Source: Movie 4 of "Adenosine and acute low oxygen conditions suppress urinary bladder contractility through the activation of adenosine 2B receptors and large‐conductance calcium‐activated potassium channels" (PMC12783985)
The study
The authors use whole mouse bladders, cannulated, pressurized and bath-perfused ex vivo at 37°C, to test how adenosine receptors and acute low oxygen affect bladder smooth muscle activity.

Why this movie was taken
It compares three conditions, side by side: hypoxia (left; 10 mM sodium sulphite, an oxygen scavenger, with 95% N2/5% CO2), the A2B adenosine receptor antagonist PSB 603, 500 nM (middle), and PSB 603 plus hypoxia (right). Smooth muscle expresses the calcium sensor GCaMP6f, shown in grey (widefield, 25.1 frames per second). Coloured overlays map the prevalence of extracted calcium events, accumulating their area and duration at each point; value is shown by both spectrum colour and height. The printed clock runs from 0 to 14.30 s. A small field-of-view label is printed but hard to read (perhaps 15.0 mm).

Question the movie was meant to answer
How much calcium activity occurs across the bladder surface in each of the three conditions, and where?

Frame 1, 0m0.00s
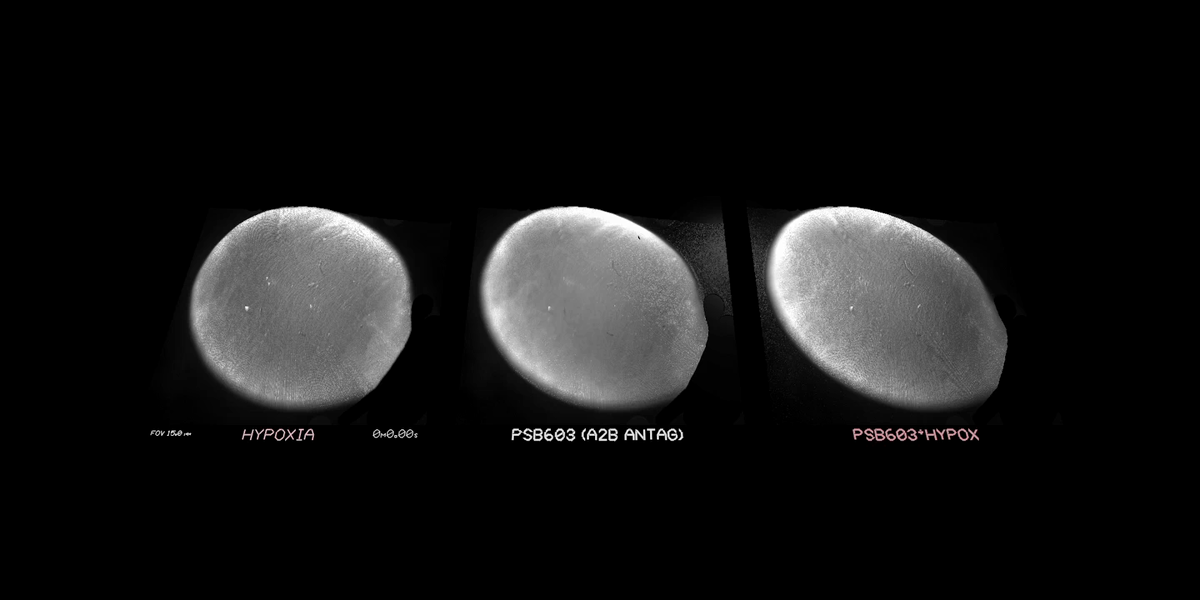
The system is the detrusor, the smooth muscle wall of a mouse urinary bladder, here distended by pressure into a rounded sac. Its cells lie in interlacing bundles, faintly visible in the close-up as fine texture and oblique streaks. In other work, detrusor cells fire spontaneous action potentials: L-type channels admit calcium, electrical coupling spreads activity along a bundle, and calcium-calmodulin activates myosin. During filling, such local events produce small, non-voiding contractions, which can excite stretch-sensitive sensory nerves.

Adenosine, formed largely from ATP breakdown, can restrain this excitability. A2B receptors typically couple through Gs to raise cAMP, favouring potassium channel opening and relaxation. Low oxygen commonly increases adenosine but also limits ATP supply and may affect ion channels directly. Comparing hypoxia, A2B blockade and both together asks how much of the hypoxic response requires this receptor.

At time zero, GCaMP6f shows diffuse fluorescence across all three walls, without an obvious discrete flash, and no events have accumulated on the maps. One frame cannot establish quiescence. The brighter rim probably reflects a longer optical path through curved wall rather than higher calcium. Similar surface landmarks suggest the same bladder under each treatment, with the differing outlines perhaps partly due to tilted display.

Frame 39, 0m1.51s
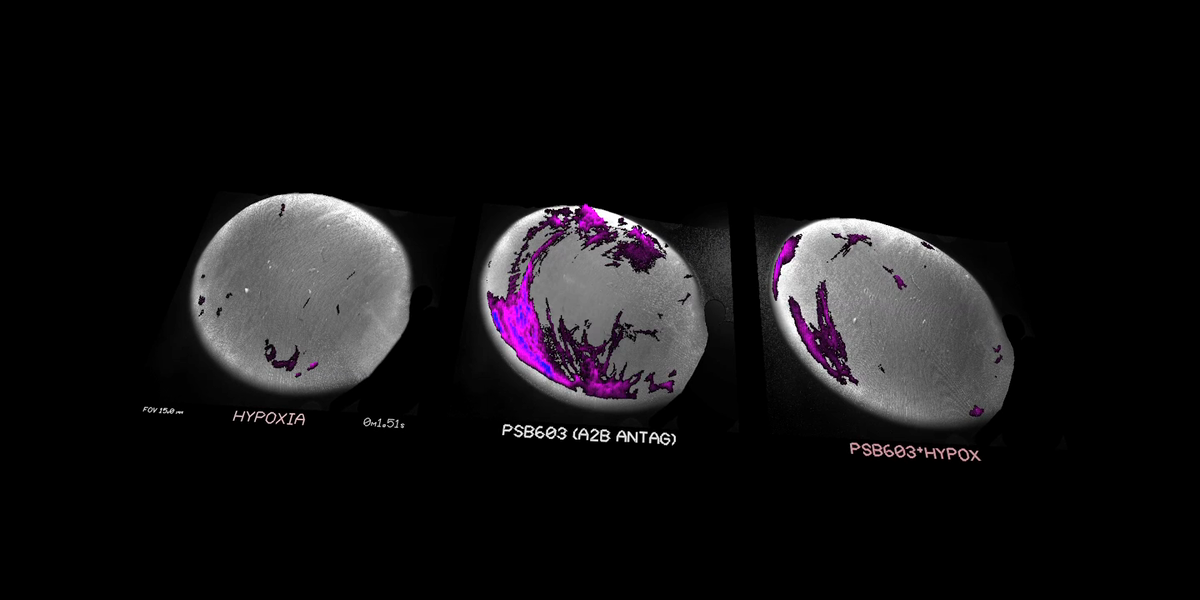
Blocking A2B receptors leaves the detrusor able to recruit large groups of cells. With PSB 603 alone, GCaMP6f events already mark long strips on one flank and a separate patch on the upper margin within the first 0.1 s. Those bundles were therefore probably firing before accumulation began, rather than being recruited from one source. A curved tract then joins flank to upper margin by about 0.75 s, filling from both ends: it lengthens up from the flank strips while small foci appear below the margin from about 0.5 s and extend to meet it. From about 0.9 s, a neighbouring marginal area becomes active and branches into the wall. This elongated, subsecond growth fits action potentials passing between coupled cells along interlacing bundles, probably with L-type calcium entry, though the two-ended filling also points to separate start sites. The first flank's rising value shows continued or repeated activity, but the map is cumulative, so persistent colour does not mean calcium stays high.

Under hypoxia alone, activity is limited to small foci and a short, late patch near the lower margin. Combined treatment shows strips on the same flank equally early, but they expand much less. With no untreated control and only 1.5 s, the timing of bursts could explain these differences as well as oxygen could.

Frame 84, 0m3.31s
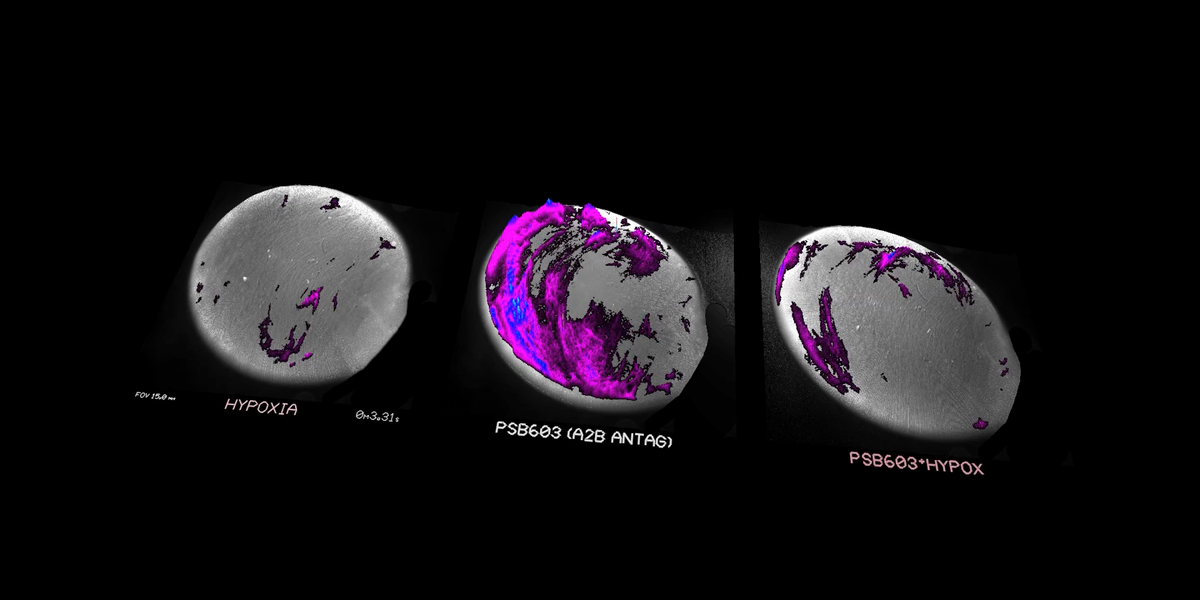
Under A2B blockade alone, the detrusor keeps recruiting new bundles while some earlier ones gain further events. The separate branches at the lower margin fill into a nearly continuous sheet by about 2.1 s, suggesting that activity reaches neighbouring bundles as well as running along them. From about 2.4 s a tract extends from this sheet into the wall, curving parallel to the first one. A silent region at the upper flank edge is then recruited from two places at once: activity advances from the upper margin while an isolated focus lights up lower on the edge at about 2.45 s, and the two merge by about 2.75 s. Growth of each front fits electrical coupling, but the detached focus means some muscle starts firing independently or is reached by a route the map does not show. By 3.31 s events have covered somewhat over half of the visible wall.

With hypoxia added, the early flank strips barely change, so those bundles have largely fallen quiet. A separate band develops along the upper margin, with repeated or prolonged activity at one focus. Hypoxia alone adds only small, scattered patches, including one in the inner wall at about 2.6 s. Bundles therefore still fire in low oxygen, though 3.3 s is too short to tell weaker recruitment from a pause between bursts.

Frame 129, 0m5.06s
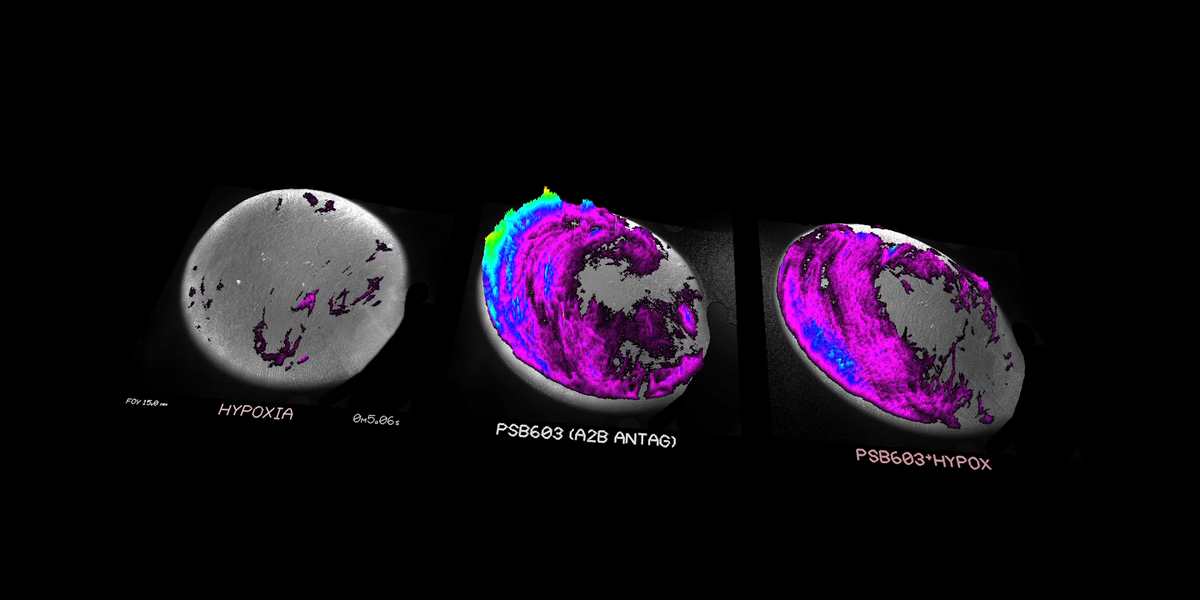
With A2B receptors blocked, hypoxic detrusor recruits bundles across much of the wall: the area with events rises from about 18% to 62% between 3.31 and 5.06 s. Thin, parallel tracts extend from the upper margin by about 3.6 s, some beginning as detached fragments within the wall, while the old flank strip lengthens along the edge. A separate strip starts near the lower margin at about 3.6 to 3.75 s and climbs to meet a descending tract by about 3.95 s. By about 4.2 s the tracts run nearly the length of the wall, and the gaps between them then largely fill. Activity thus runs along bundles first, then probably crosses to neighbours through electrical coupling, but starts at both ends suggest several sites firing nearly together. The flank's rising value means repeated or sustained calcium events. Low oxygen therefore does not prevent wide recruitment once A2B receptors are blocked.

Hypoxia alone adds only scattered patches, mostly on one side. The contrast fits hypoxic adenosine restraining excitability through A2B receptors and cAMP, but without an untreated control that remains a guess.

PSB 603 alone keeps adding activity along the upper flank, its most active region, while recruiting the opposite side more patchily. A central patch stays without detected events in both blocked conditions.

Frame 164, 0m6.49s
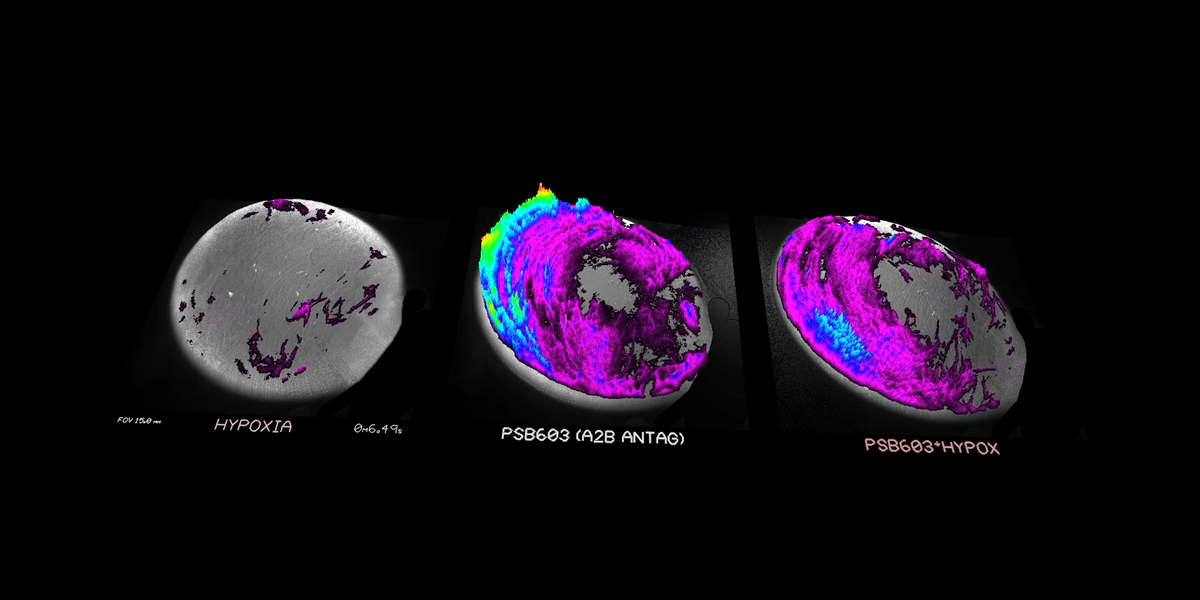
The hypoxic, A2B-blocked detrusor finishes a burst, while in the PSB 603 recording the wall starts a fresh one. In the combined condition, bundles recruited earlier add further calcium events, and accumulated value climbs along the flank until about 5.8 s, then nearly levels off. Few new bundles join, so this phase mostly re-excites or prolongs activity in the same muscle. The plateau implies that most cells have dropped below event threshold, probably as potassium channels repolarize them and pumps clear calcium. Those pumps need ATP, so low oxygen has probably not abolished calcium removal.

With PSB 603 alone, the flank strips that fired first had held level since about 2.9 s. From about 5.2 s they gain value again in curved strips, so the same bundles have recovered and are refiring; the upper flank adds more modestly. Muscle on the opposite upper side is recruited between about 5.0 and 5.9 s, narrowing the event-free central patch.

Hypoxia alone still permits local firing: a small group at the upper margin is recruited from about 6.0 s but does not spread across the wall.

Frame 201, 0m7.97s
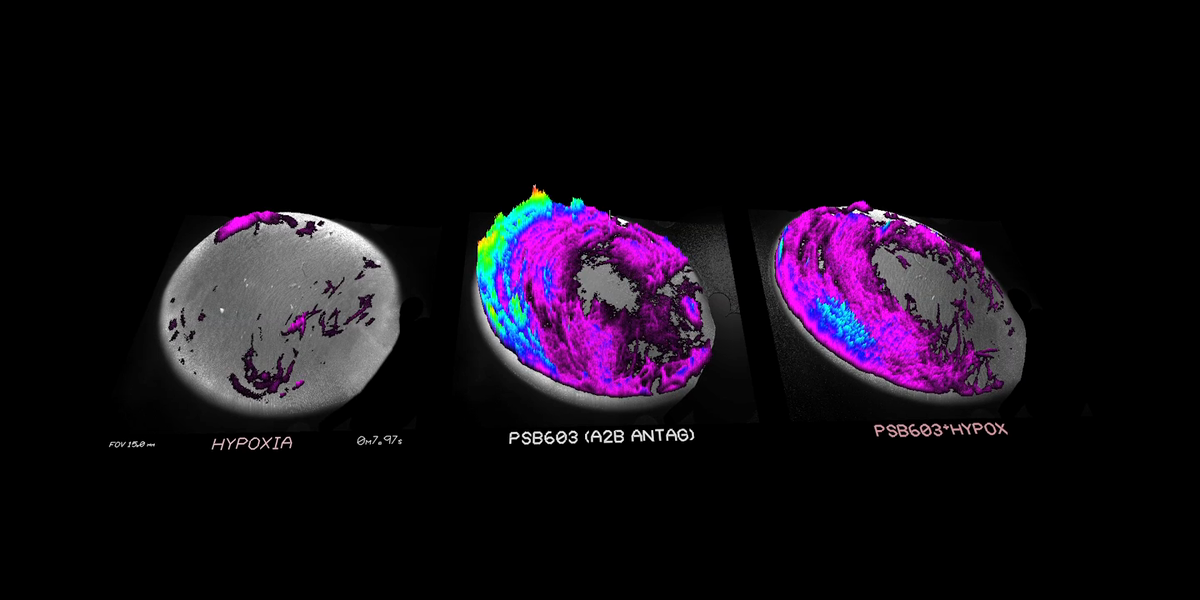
Hypoxic detrusor without A2B blockade now recruits a coherent marginal group, while widespread recruitment pauses in both blocked conditions. Under hypoxia alone, the small upper-margin focus and a second focus beside it merge at about 6.7 s and lengthen into a strip by about 7.0 s, which then gains value until about 7.6 s with little further spread. These cells therefore continue or repeat their calcium events. Local coupling along the margin could join the foci, although two sites firing close together would look the same. A short curved tract also appears near the lower margin. The limit probably lies in exciting enough neighbouring muscle to carry activity inward, although bundle orientation could also confine it.

With PSB 603 alone, the flank burst ends by about 7.0 s, the upper flank edge then adds only modest value, and the event-free centre persists. Under combined treatment, the large flank region stays level, but a small focus at the upper flank edge keeps accumulating until about 7.7 s and a new patch appears on the upper margin. Repolarization is thus probably regional, leaving some bundles firing. Bursts and lulls in each recording make short comparisons unreliable.

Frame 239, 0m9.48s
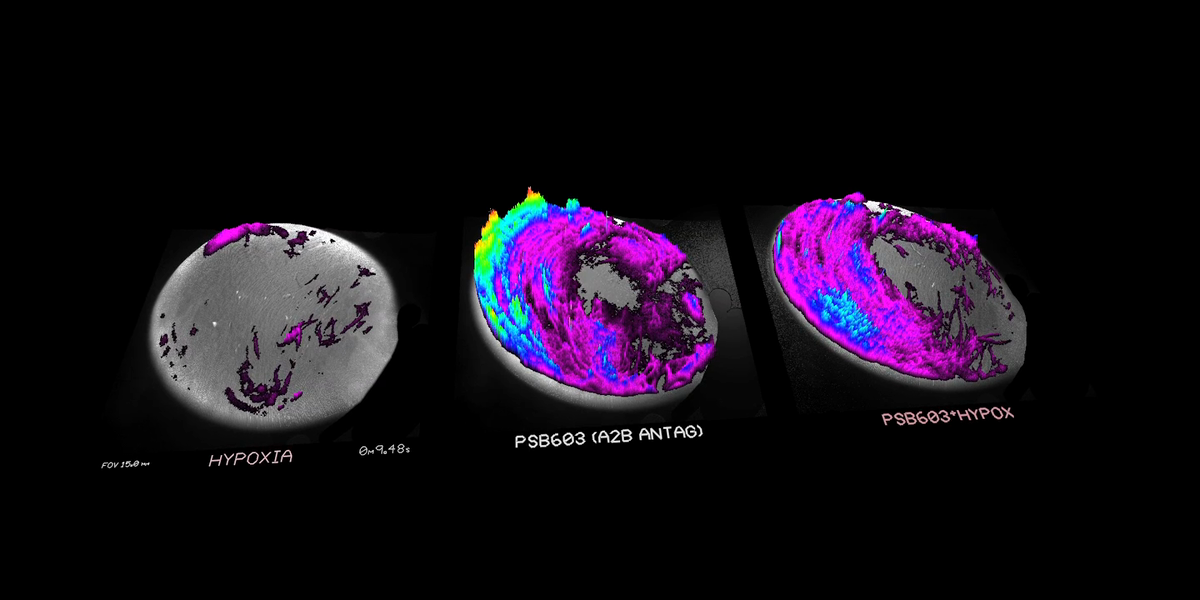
With A2B receptors blocked, the hypoxic detrusor ends its lull by re-exciting muscle it had already used. A bundle at the upper margin gains value first, from about 8 s, followed from about 8.5 s by a curved tract bordering the event-free centre; both strengthen until 9.48 s. Parallel strips on the upper flank gain a little too, and a narrow silent gap between bundles fills by about 9.2 s. The tract last gained value before 4.7 s, so its cells have recovered enough to fire again, probably as L-type channels regained availability. The earlier flank hotspot stays nearly level, so the active site has shifted between bundles.

With PSB 603 alone, a tract in the lower wall gains value from about 8.4 s and slows by about 9.4 s. The upper flank edge also climbs, mostly before 8.7 s, while the rest of the flank is level, again suggesting regional firing. In both, activity runs beside the central patch without crossing it, perhaps because of bundle layout, low excitability or weaker detection there.

Under hypoxia alone, the upper-margin group has stopped accumulating. Small new patches appear in the inner wall and on the side away from the silent flank, so firing stays scattered without recruiting the wall.

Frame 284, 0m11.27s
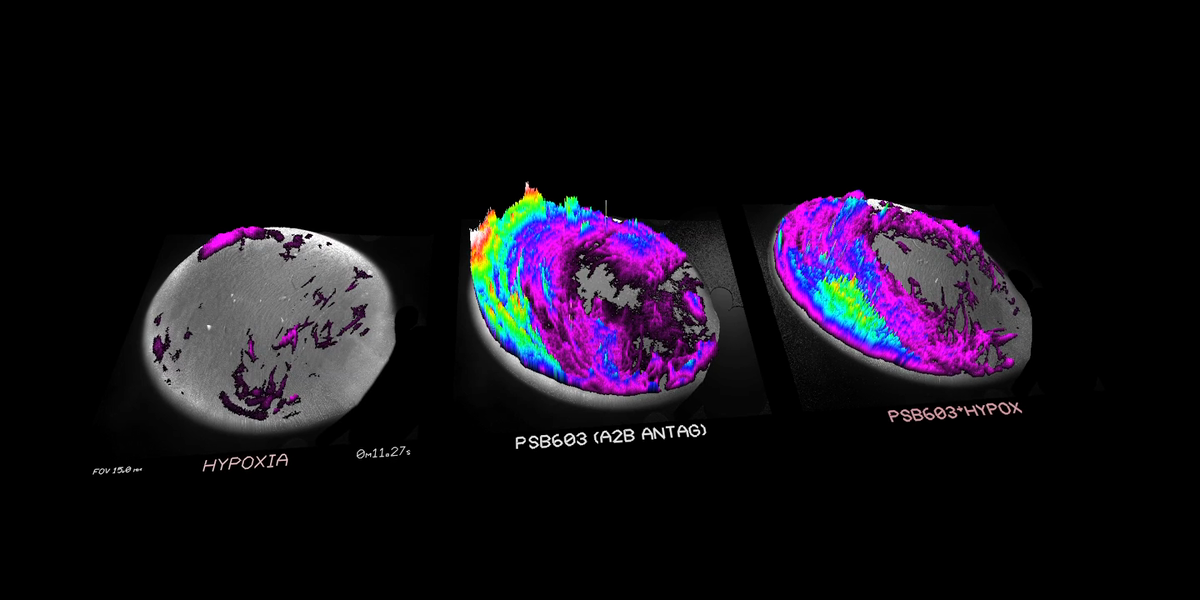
The hypoxic, A2B-blocked detrusor returns to its earlier flank hotspot, so last note's shift in active site was temporary. After about 4 s nearly level, these cells accumulate GCaMP6f events again from about 9.8 s, climb steadily to about 11.0 s and then slow, while added activity extends down the flank. The tract beside the centre led this burst, suggesting either slow transverse recruitment or separate pacemakers firing in turn. Because the active area hardly widens, this is mainly refiring of the same bundles, probably paced by recovery of membrane excitability.

With PSB 603 alone, a similar burst begins around 10.4 to 10.7 s: curved flank strips gain value and muscle beneath the upper margin is re-excited. By 11.27 s events encroach on the formerly silent centre, so at least its edges are excitable and detectable.

Hypoxia alone slightly enlarges one flank patch and the lower-margin group. Local firing persists there, still without wall-wide recruitment.

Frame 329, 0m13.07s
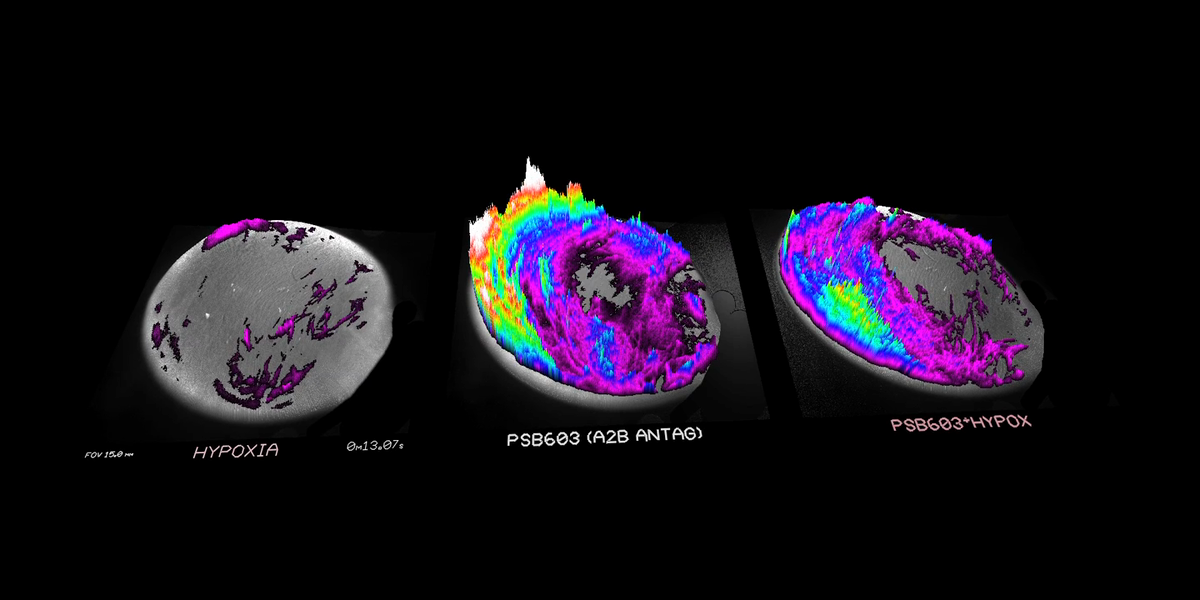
With PSB 603 alone, the detrusor's burst goes on and now mostly re-excites muscle already in use. The flank strips gain until about 12.3 s, the upper flank edge climbs throughout to the highest value on any map, and a curved strip nearer the centre keeps gaining, so calcium events repeat or persist along the same bundles. The lower-wall tract refires from about 12.0 s. New recruitment is brief: a silent area in the lower wall opposite the flank fills by about 11.9 s. The central patch then hardly shrinks, so activity again stops at its border, suggesting lower excitability or weak coupling there, though weaker detection remains possible.

In the combined condition, the flank hotspot gains only slightly while muscle at the upper flank edge accumulates from about 11.3 s until about 13 s, starting just as the hotspot's burst ends. Firing has probably shifted along the flank again, consistent with slow handover between bundles or with separate sites firing in turn.

Under hypoxia alone, the lower-margin group extends into short, parallel strips at about 12 s and a small flank patch appears by about 12.75 s. Bundles there can fire and conduct locally, but still do not recruit the wall.

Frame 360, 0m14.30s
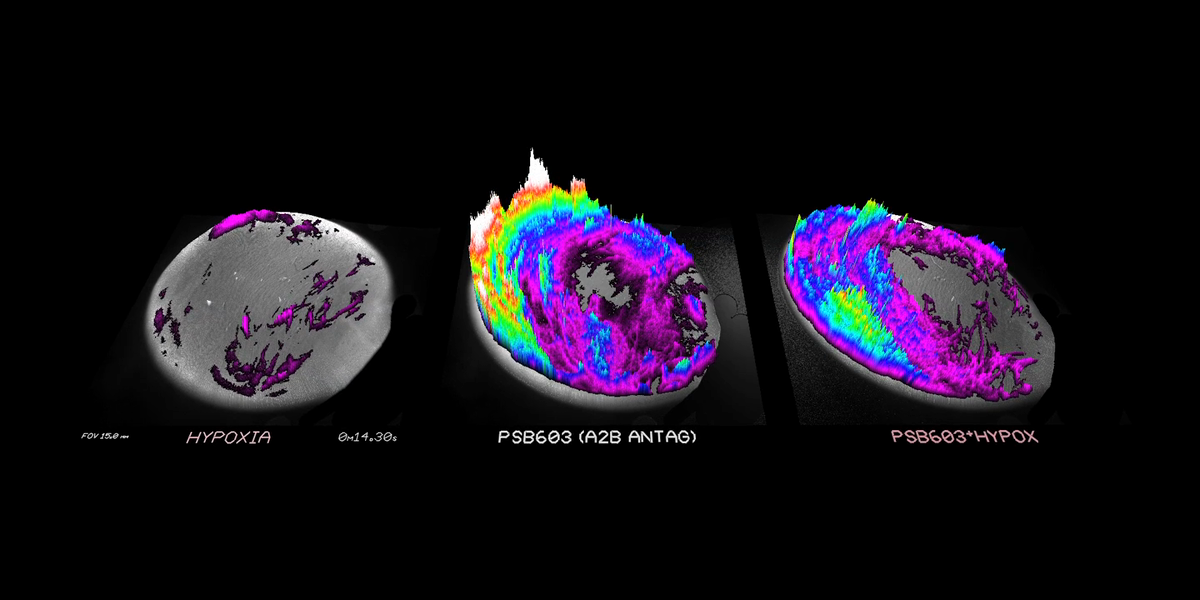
With A2B receptors blocked, hypoxic detrusor ends the recording by refiring the pair of sites that ended its last lull. In the combined condition, the upper-margin bundle gains value steeply from about 13.1 s, forming a ridge by 14.30 s, and the tract beside the event-free centre follows from about 13.5 s. The tract's bursts began at about 3.6, 8.5 and 13.5 s, so the same muscle recovers and refires roughly every 5 s. The lower flank hotspot, the upper flank edge that had just fired and the event-free centre barely change.

PSB 603 alone adds little beyond the upper flank peak, which stops rising by about 13.5 s, and the lower margin, so its burst is waning. Under hypoxia alone, the lower-margin strips gain slightly without spreading.

Over 14.30 s, events have touched about 87% of the visible wall with PSB 603 alone, 71% in the combined condition and 18% under hypoxia, and accumulated value ranks the same way. This fits A2B signalling restraining detrusor recruitment during hypoxia. The lower combined total leaves open that low oxygen also limits activity independently of A2B, though burst timing and the missing untreated control leave this uncertain.

